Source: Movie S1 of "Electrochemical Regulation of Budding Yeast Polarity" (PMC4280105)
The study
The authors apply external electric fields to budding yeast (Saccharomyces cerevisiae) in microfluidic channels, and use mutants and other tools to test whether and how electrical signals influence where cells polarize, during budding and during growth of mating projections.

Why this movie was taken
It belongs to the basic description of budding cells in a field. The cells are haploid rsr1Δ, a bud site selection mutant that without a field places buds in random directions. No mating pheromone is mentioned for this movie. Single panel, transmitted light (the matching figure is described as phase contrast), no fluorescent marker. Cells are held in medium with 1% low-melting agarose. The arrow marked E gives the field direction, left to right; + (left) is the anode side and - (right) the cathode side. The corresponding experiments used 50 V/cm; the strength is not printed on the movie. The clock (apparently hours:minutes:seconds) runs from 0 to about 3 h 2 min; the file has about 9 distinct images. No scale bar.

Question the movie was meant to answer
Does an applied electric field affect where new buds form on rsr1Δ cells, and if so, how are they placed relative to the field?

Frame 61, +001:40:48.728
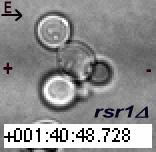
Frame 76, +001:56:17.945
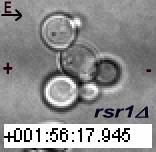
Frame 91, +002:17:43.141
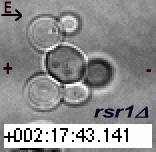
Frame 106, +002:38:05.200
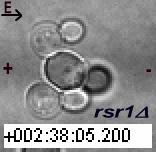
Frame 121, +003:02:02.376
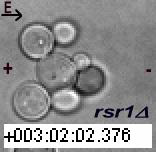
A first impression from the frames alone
The mother's probable second bud again faces the cathode, beside the first and on the other side of the field axis. Seen: a small bud appears by 3 h 2 min about 20 degrees to one side of the axis through the mother, while her first bud lies about 15 degrees to the other. Her rim was already interrupted at this place at 2 h 38 min. The bud touches both the mother and the first bud, so parentage is not proven. Inference: if the mother is the parent, the field may re-impose the same pole in each cycle, with the new site pushed aside by the first bud or its division remnant. Alternatives are an Rsr1-independent memory of the last site, crowding, or budding by the first bud itself.

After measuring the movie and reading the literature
Yeast mother's second bud also faces the cathode
In an electric field, one yeast cell lacking its normal bud-placement gene probably made a second bud that, like its first, faced the negative electrode; the published field effect predicts this, and a single case cannot separate it from memory or repulsion between sites.

The tests that would settle this could not be run: no neck marker, no stack, no field reversal between buds, no unexposed control. The second-bud claim rests on one mother.

Yeast cells lacking Rsr1 cannot read the landmarks that normally place a bud, and the source paper shows that a field then steers buds to the cathode side. In this movie 4 of 4 new buds do so, if the small late bud belongs to the mother.

That bud is real. It is present at 3:02, about 22 degrees above the field axis, with the first bud about 15 degrees below and a projected separation of 36 degrees (28-46). The first bud emerged about 27 degrees off axis and moved nearer later, so its late angle is not its origin. The rim gap at 2:38 is measurable, but lies beside the first bud's halo.

The mother is the likely parent, not the proven one. Her rim is open at the contact and the first bud's is not; yet the same test misses the true neck between mother and first bud. If the first bud were the parent, its bud would point away from the cathode (cos -0.43). The interval of roughly 97-133 minutes is compatible with the paper's second-bud timing at 50 V/cm.

The simplest cause is the published one: polarity caps turn to the cathode before budding in rsr1Δ cells. With a mean cosine of 0.70-0.78, two independent buds lie within 45 degrees in about two thirds of cases and on opposite sides half the time, so nothing here requires the second to have been pushed aside. One paper figure gives a weaker bias in W303, under which the match is less expected. Re-budding inside old division sites is known to be blocked; whether that shaped this bud is untested. Attractive memory has no support: rsr1Δ diploids without a field were modelled as budding at least 46 degrees from the previous bud. It is not excluded, because it predicts the same pole. Crowding may contribute.

No other movie shows re-budding rsr1Δ cells. The figures opened give bud angles without bud order. What remains new is one paired angle in one cell: an expected instance of a reported effect, informative only in a larger set with field reversal.

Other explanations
Bud of the first bud B: about 15%. For: tangent to B, and the junction tests miss B's own neck. Against: it would point at 115 deg, cos -0.43, away from the cathode, and B's rim is unbroken there (weak evidence).
Rsr1-independent memory of the last site: about 8%. Against: rsr1Δ diploids without a field are not quite random relative to the previous bud and are modelled at 46-180 deg, mean about 102, i.e. away from it. Not excluded, as field and memory predict the same pole.
Crowding as main cause: about 7%. Neighbours cover the mother's anode-side shoulders and bottom.
Chance direction: about 5% after weighing the population data; a random in-plane direction lies within 25 deg of the axis in 14% and within 45 deg of the first bud in 25%, so this event alone does not reject it.
Optical artefact: negligible for the 3:02 bud, substantial for the 2:38 rim gap.

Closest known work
PMC4280105 (source, opened): nearest. Same movie, strain and field; cathodal buds and turning caps. Left as new: one first-to-second bud angle in one mother, n=1.
PMC5536948 (opened in passages): rsr1Δ diploids without a field; new bud not completely random relative to the previous one, modelled at 46-180 deg, mean about 102; light targets bias the next bud. Differs: light, diploid. Its supplementary histogram was not seen.
PMC7328677 (review, opened in passages): Rga1, Nba1 and Nis1, with Gps1, block re-budding within division sites. No field.
PMC3582507 (opened in passages): Gps1 inhibits Cdc42 at the division site; includes bud1Δ (=rsr1Δ) cells. No field.
PMC1885950 (search listing only): Candida hyphal orientation.

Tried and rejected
Distinct bud before 3:02: none, only a rim gap at 2:38. Border profiles: only weakly discriminating. Rim interruption with known necks as controls: T and L rims brighter at their necks (minimum 111, and 102-105) but some free arcs equally bright, and the B-mother neck not detected, so the test is not decisive. Automatic circle fit of the small bud: failed. Height offset from opposite focus contrast: dropped, since in-plane distances equal sums of radii. Repeats in five other movies: none suitable. Literature on successive-bud angles in a field: nothing closer in the searches.

